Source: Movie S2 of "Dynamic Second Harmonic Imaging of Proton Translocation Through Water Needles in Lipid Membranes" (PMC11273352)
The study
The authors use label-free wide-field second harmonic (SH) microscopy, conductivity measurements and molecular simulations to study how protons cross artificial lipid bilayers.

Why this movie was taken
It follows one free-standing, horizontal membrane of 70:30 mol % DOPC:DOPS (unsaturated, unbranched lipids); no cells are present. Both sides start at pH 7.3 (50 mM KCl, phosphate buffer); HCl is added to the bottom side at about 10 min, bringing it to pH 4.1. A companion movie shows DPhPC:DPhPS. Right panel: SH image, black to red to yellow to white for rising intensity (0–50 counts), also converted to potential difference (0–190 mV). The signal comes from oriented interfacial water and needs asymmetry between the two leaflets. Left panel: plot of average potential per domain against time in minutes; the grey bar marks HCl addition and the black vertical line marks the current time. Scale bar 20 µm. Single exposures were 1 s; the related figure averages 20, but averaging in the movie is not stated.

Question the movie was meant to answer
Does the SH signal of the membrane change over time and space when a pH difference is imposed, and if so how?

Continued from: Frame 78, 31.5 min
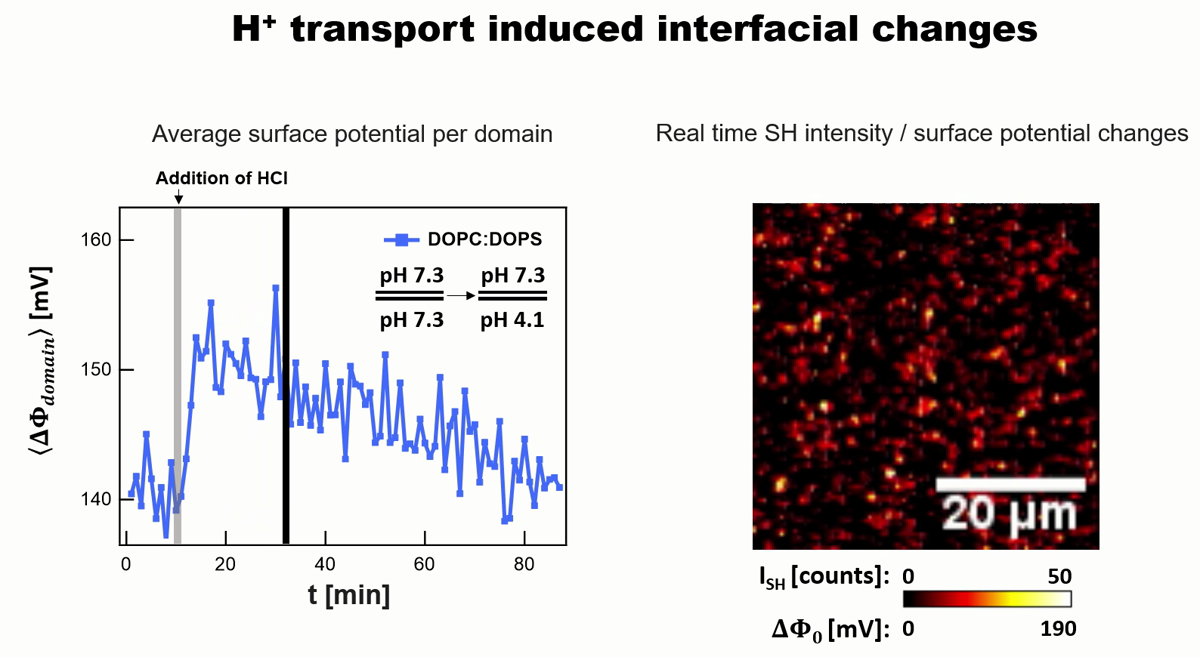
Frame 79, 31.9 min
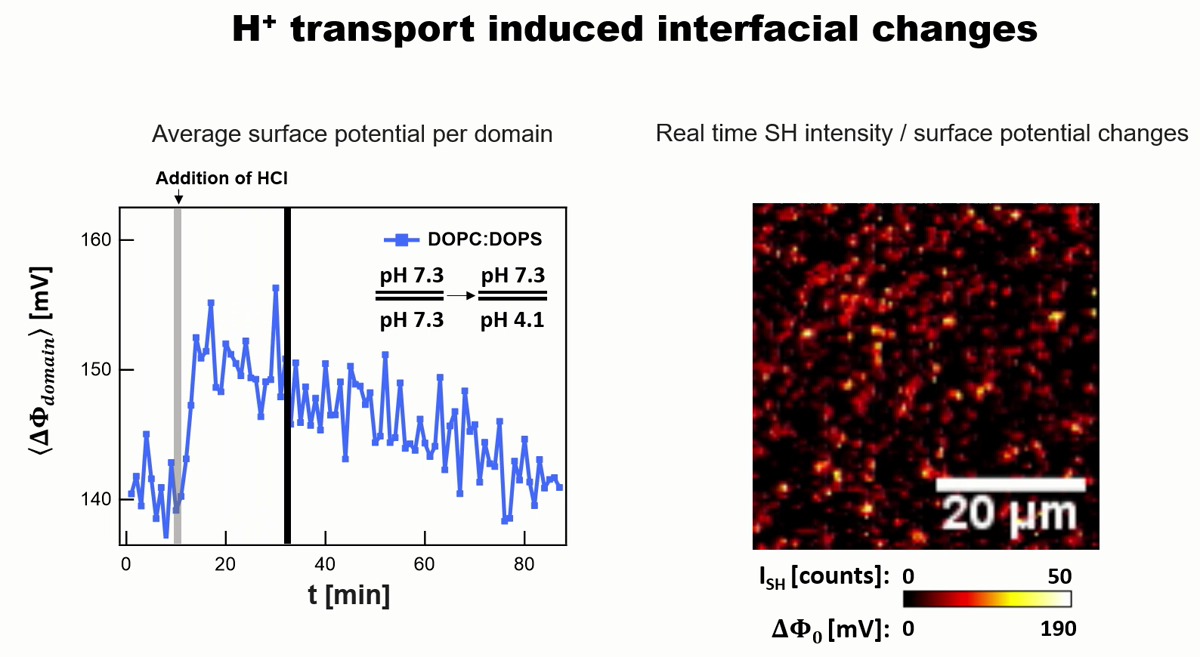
The membrane does not visibly change state over these 24 seconds: the average per domain is still near 151 mV at 32 min, above the resting maximum of 145, so lower-leaflet DOPS probably remains more protonated than upper-leaflet DOPS.

What changes is where the leaflets are out of balance. None of the brighter patches of 31.5 min clearly persists in place. New ones about 1–2 µm wide lie scattered across the membrane, including a short row some 5 µm long in a loosely crowded region, and none matches the large saturated spots of 30.3 min. Patches cover 8% of the membrane in one view and 10% in the next, within the usual scatter, so a new arrangement at similar coverage suits random local fluctuations on top of a steady leaflet difference. Lipids in a fluid bilayer could diffuse ten micrometres or more in this interval, so such patches would not be expected to stay put, and photon noise may add to the reshuffling. Nothing here singles out a site where protons cross.

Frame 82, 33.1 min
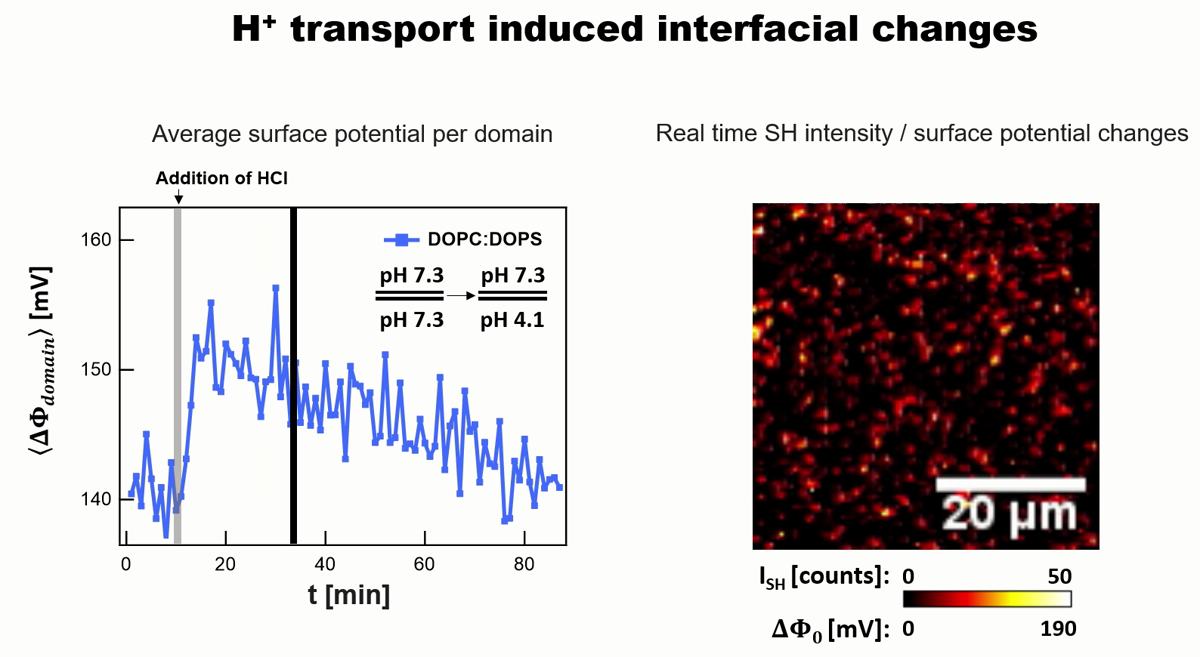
The membrane's average asymmetry dips while one of its strongest local imbalances comes and goes. The average per domain falls from about 151 mV at 32 min to 146 at 33, level with the 27 min low and barely above the resting maximum of 145. The next plotted point is back near 150, so this dip alone does not show the leaflets evening out. The lower leaflet's extra DOPS protonation probably persists, although its margin over rest now looks small at times.

At 32.3 min a saturated spot about 3 µm wide, flanked by smaller ones, appears near the field edge; it is gone by 32.7. A small intense spot elsewhere at 32.7 is gone by 33.1, when mostly moderate patches remain. A brief burst of proton crossing through clustered defects could disturb water and headgroups this locally, then let the bilayer reseal. Drifting lipid debris fits too, and falling average potential beside so strong a spot again weakens any simple link between them.

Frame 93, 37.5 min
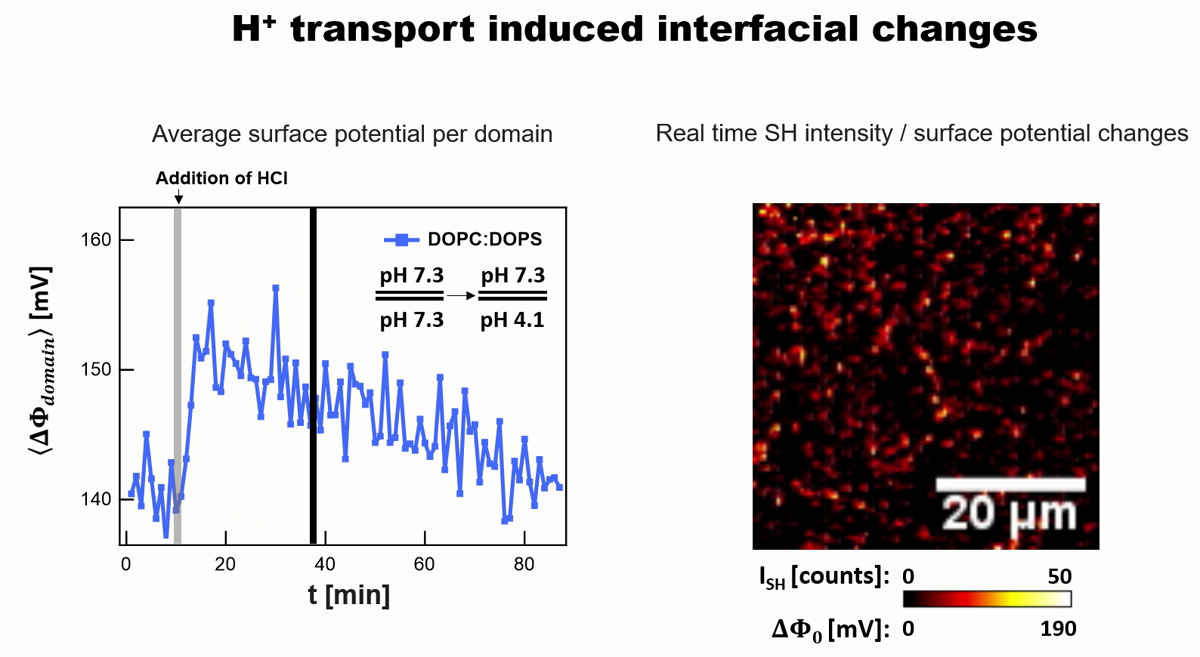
The membrane is beginning to lose its extra asymmetry. From 33 to 38 min the average per domain swings between about 146 and 150.5 mV, centred near 147–148 rather than the 151 of the first 10–15 min after the acid response. The total signal has slipped with it, by about a tenth. I treated the dips at 27 and 33 min as isolated scatter; they now look more like the start of a slow decline, although the average still lies above the resting range.

With acid still below, the leaflets are probably becoming more alike as protons cross and neutralize some upper-leaflet DOPS. Slow lipid flip-flop or a rise in lower-side pH would give the same trend.

Intense spots 1.5–2.5 µm wide appear at 34.3, 34.7 and 35.1 min, tens of micrometres apart, then elsewhere at 35.9 and 36.7. At 37.1 min one lies only about 1.5 µm from the 36.7 site, a rare hint that a site can stay active or a particle linger, but it is gone by 37.5, when only moderate patches remain. Scattered, resealing defects could let protons through this way, but drifting debris is not excluded.

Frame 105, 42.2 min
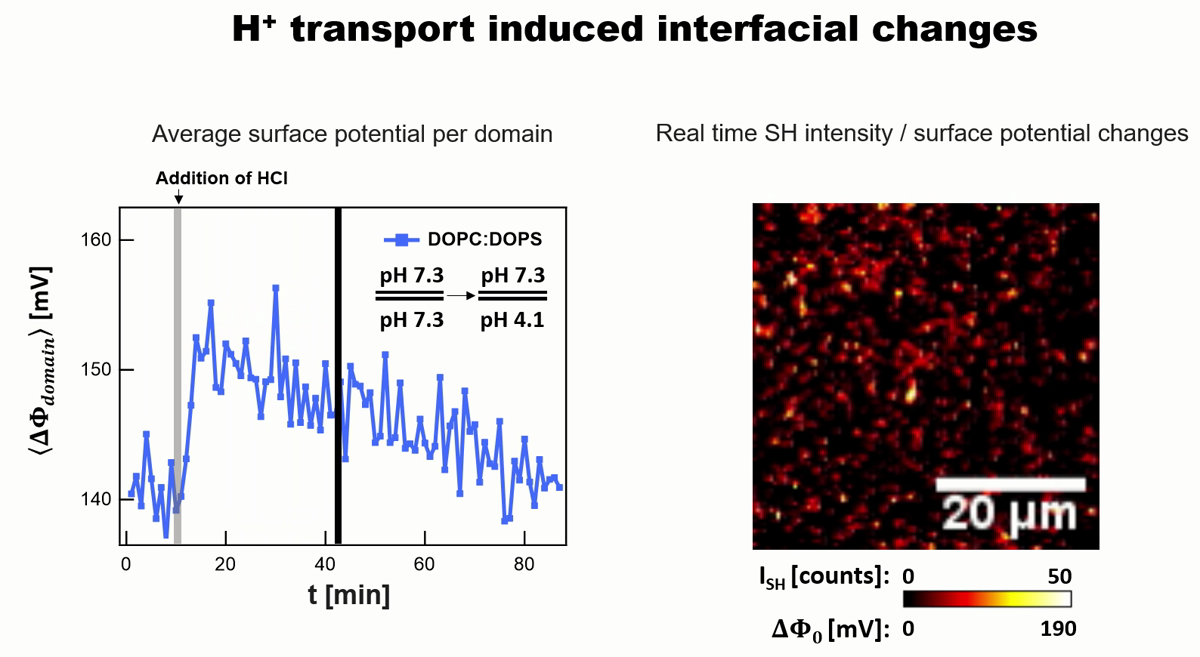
The membrane stays in its slow, noisy loss of asymmetry, with no new step. The average per domain runs at about 145–148 mV from 37 to 39 min, touches 150.5 at 40, then returns to 146–147 by 41–42. That is above most resting values but below the early plateau, so the leaflets probably still differ, by less than before.

My suggestion that crossing protons neutralize upper DOPS needs a caveat: the upper phosphate buffer should absorb most of them, so the upper surface would have to acidify well below the bath's pH 7.3. Protons probably cross mainly as bare charges rather than as neutral HCl: in DOPC:DOPG vesicles given HCl, H⁺ dominated the flux and built up an opposing voltage that limited it (PMC9279353). Crossing slowed in that way would suit so gradual a decline.

Intense spots appear at 41.0 min, then as a pair about 9 µm apart near the field edge at 41.4, and elsewhere at 41.8 and 42.2; none persists to the next view. The 41.4 pair coincides with a low average, so brief crossing or drifting debris could explain it, but neither drives the trend.

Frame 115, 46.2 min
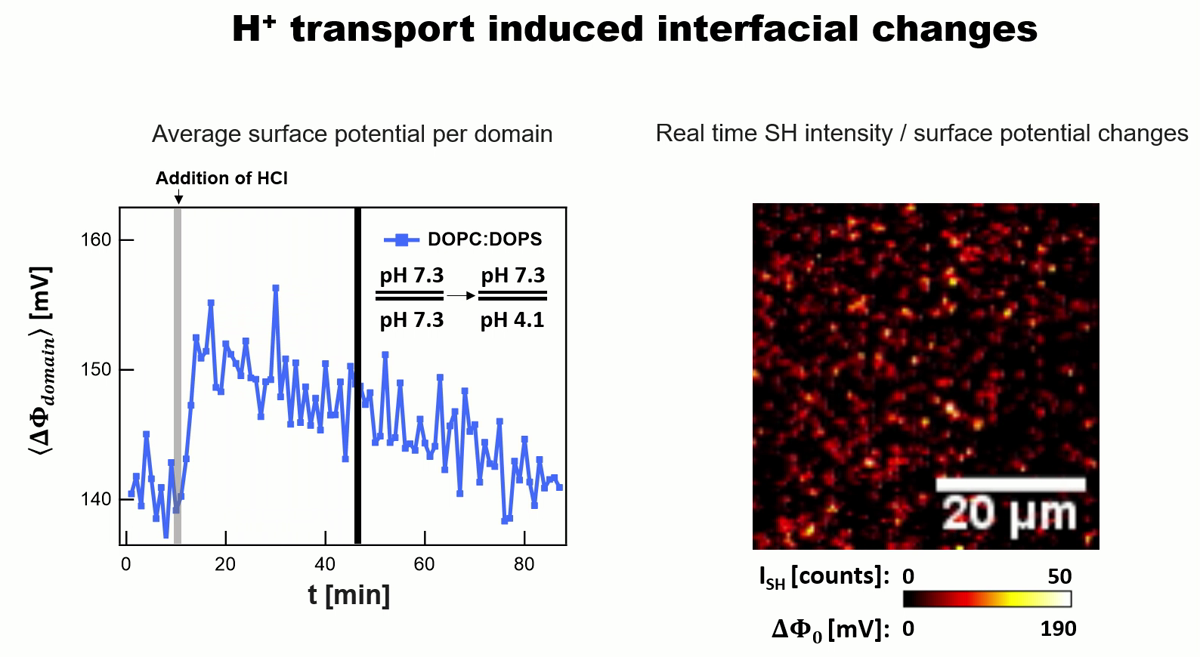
The membrane still has part of its raised asymmetry, but it now dips into the resting range: the average per domain goes from about 146–147 mV at 42 min to 149 at 43, drops to 143 at 44, the lowest since the acid climb, then returns to 149–150 by 45–46. Two leaflets that had truly evened out should not become unequal again within a minute without more acid, so this dip probably reflects local fluctuations or sampling of domains. The rebound also shows that the decline is slow and incomplete, with lower-leaflet DOPS probably still the more protonated.

At 43.0 min, two saturated spots, about 2.5 and 1.5 µm wide and 19 µm apart, appear and are gone by 43.4. The low average follows them, much as the 33 min dip followed the 32.3 min spot. Yet at 43.8 min, in the dip itself, another saturated spot about 1.5 µm wide lights up some 2 µm from the smaller one's site. That spoils a simple sequence of a proton burst followed by a smaller leaflet difference, and drifting debris remains possible. By 46.2 min only scattered moderate patches remain.

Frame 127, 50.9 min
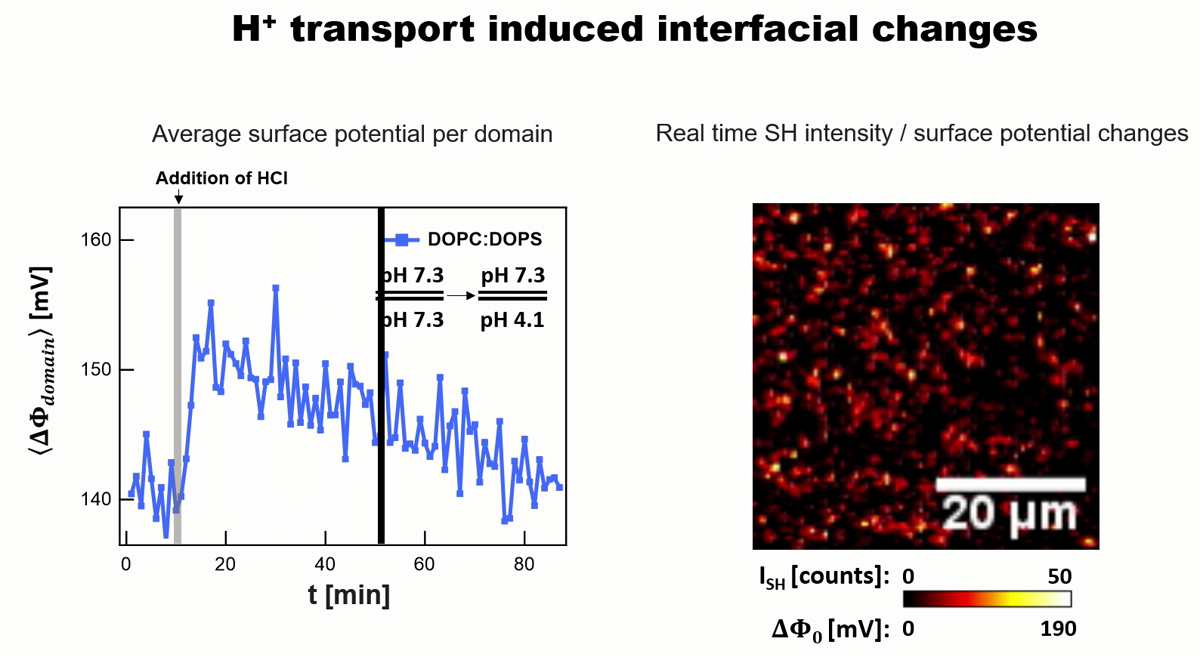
The membrane continues its slow loss of asymmetry: the average per domain falls from about 149 mV at 46 min to 147–148 at 48–49, then to 144–145 at 50–51. That drop overlaps the resting range, but the plotted next point is near 151, so the leaflets have not settled at equality. The acid response took about four minutes to build, while its loss has stretched over some 20 minutes or more. This fits a slow step across the oily core, such as net acid crossing or lipid flip-flop, rather than mixing in the bath.

At 47.8 min two saturated spots about 2 µm wide appear some 34 µm apart; both are gone by 48.6, yet the average barely changes. That weakens my guess that a dip follows a burst at such spots. Another, at the field edge at 50.1, is gone by 50.9. Brief clusters of proton-conducting defects remain possible, as does drifting debris.

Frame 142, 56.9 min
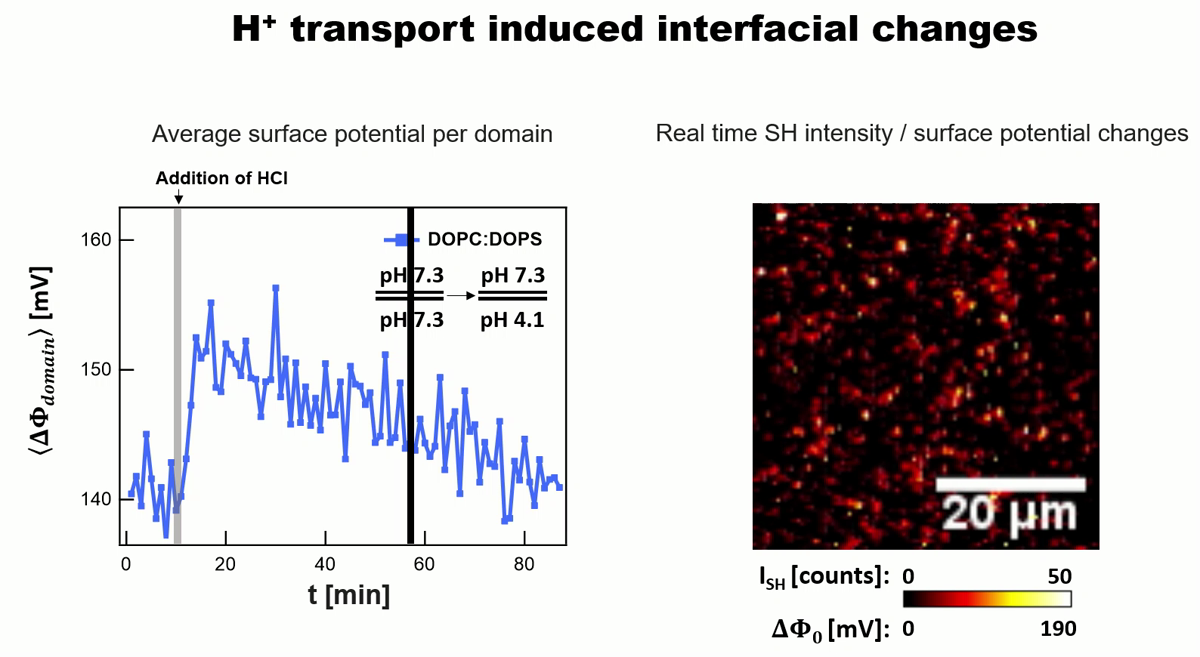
The membrane has now lost about half of its extra asymmetry. The average per domain jumps to 151 mV at 52 min and 149 at 55, but its usual level between these peaks is now about 144–145 mV, inside the upper resting range and well below the early plateau near 151. Lower-leaflet DOPS probably keeps only a small protonation excess over the upper leaflet. The decline could also mean that proton flux is waning and disturbing the interfacial water less; the average cannot separate these.

Both peaks coincide with strong local imbalances: a cluster about 6 µm long at 51.7 min, gone by 52.9, and a saturated spot about 2 µm wide at 54.9, gone by 55.7. Yet a similar spot 16–17 µm away at 54.1 accompanies a low average. Brief proton-crossing bursts could contribute to peaks, but drifting debris is not excluded. That strong spots still form as the average falls suggests local fluctuations continue while the overall leaflet difference fades.

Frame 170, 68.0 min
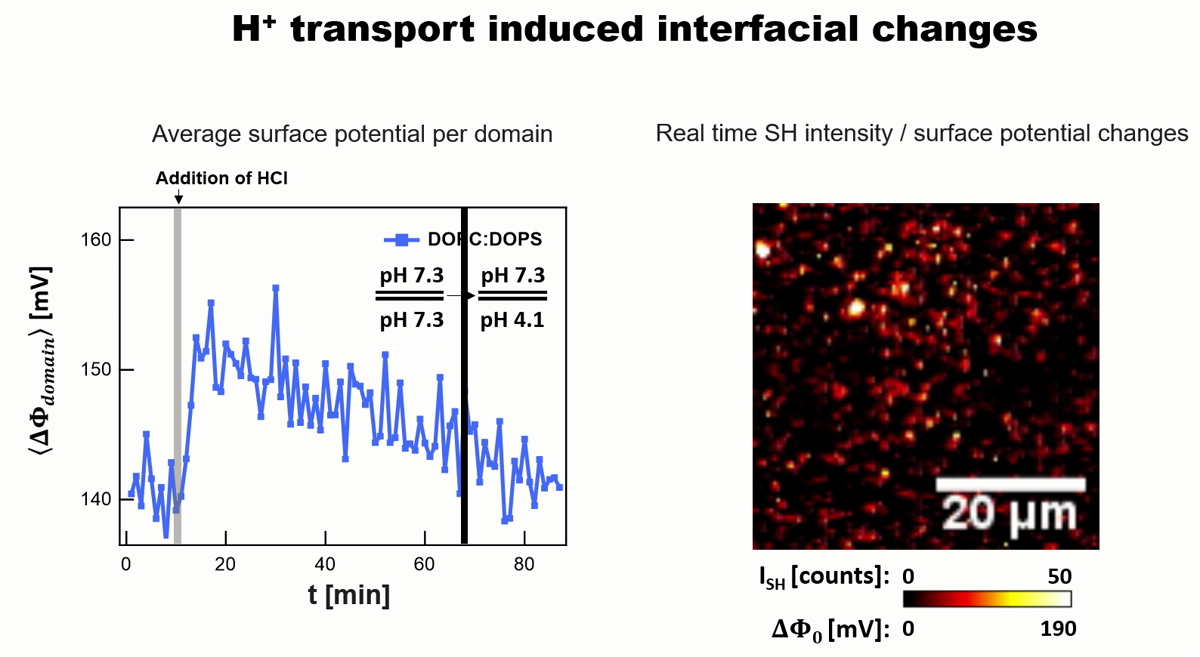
The membrane is drifting back toward its resting asymmetry, noisily and without a new step. The average per domain mostly lies at 143–147 mV, peaks near 149 at 63 min and 148 at 68, and touches 140 at 67. That last dip is the lowest since the acid climb and reaches the middle of the resting range, so by then the remaining leaflet difference is often smaller than the fluctuations. Net acid crossing or lipid flip-flop is probably still making the leaflets' DOPS more alike, though this does not mean the two baths have reached equal pH.

Strong local imbalances still form, about as often as before acid. Saturated spots about 2 µm wide appear at 57.7, 60.4, 61.6 and 62.4 min, each in a different place and gone by the next view, then two about 14 µm apart at 68.0. The 62.4 and 68.0 spots accompany the peaks, but the other three coincide with ordinary values near 144 mV. Because such spots may enter the average themselves, even a match could not show that they alter the whole membrane. Intermittent proton crossing fits, as does drifting debris.

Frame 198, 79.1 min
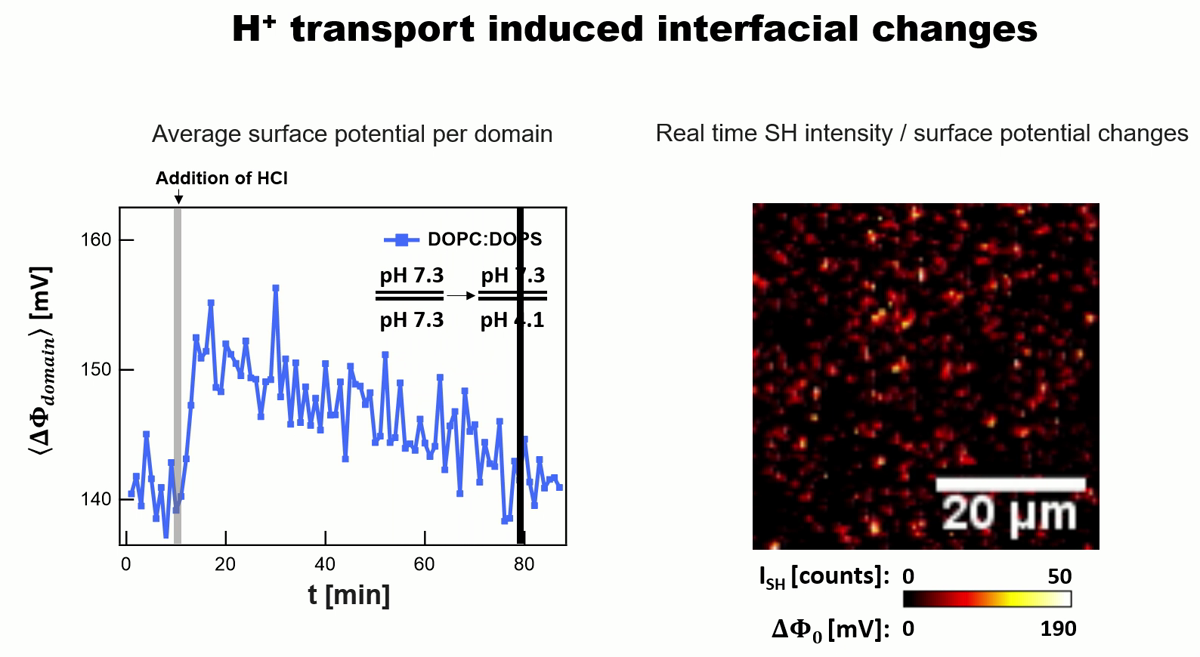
The membrane has largely lost the asymmetry that acid imposed. The average per domain falls from about 148 mV at 68 min to 141–146 over the next several minutes, then to about 138 at 76–77 before recovering to 142–143 at 78. These values now overlap the resting 137–145 mV almost completely, and the total signal has come down to near its resting level too, so any remaining difference between leaflets is hidden by their fluctuations.

The upper leaflet's DOPS has probably become nearly as protonated as the lower's, through net acid crossing or lipid flip-flop. A waning proton flux, a rise in lower-side pH or slow focus drift would also lower the signal, and none of this shows that the baths share one pH.

Strong local imbalances continue. Saturated spots about 2 µm wide appear at 71.5, 74.7, 75.1 and 76.7 min, with smaller ones at 72.7 and 73.5, each in a different place and gone by the next view. The 76.7 spot falls within the lowest average since the acid climb. Spots that keep forming while the leaflet difference fades look more like spontaneous fluctuations or drifting debris than proton bursts driven by the gradient.

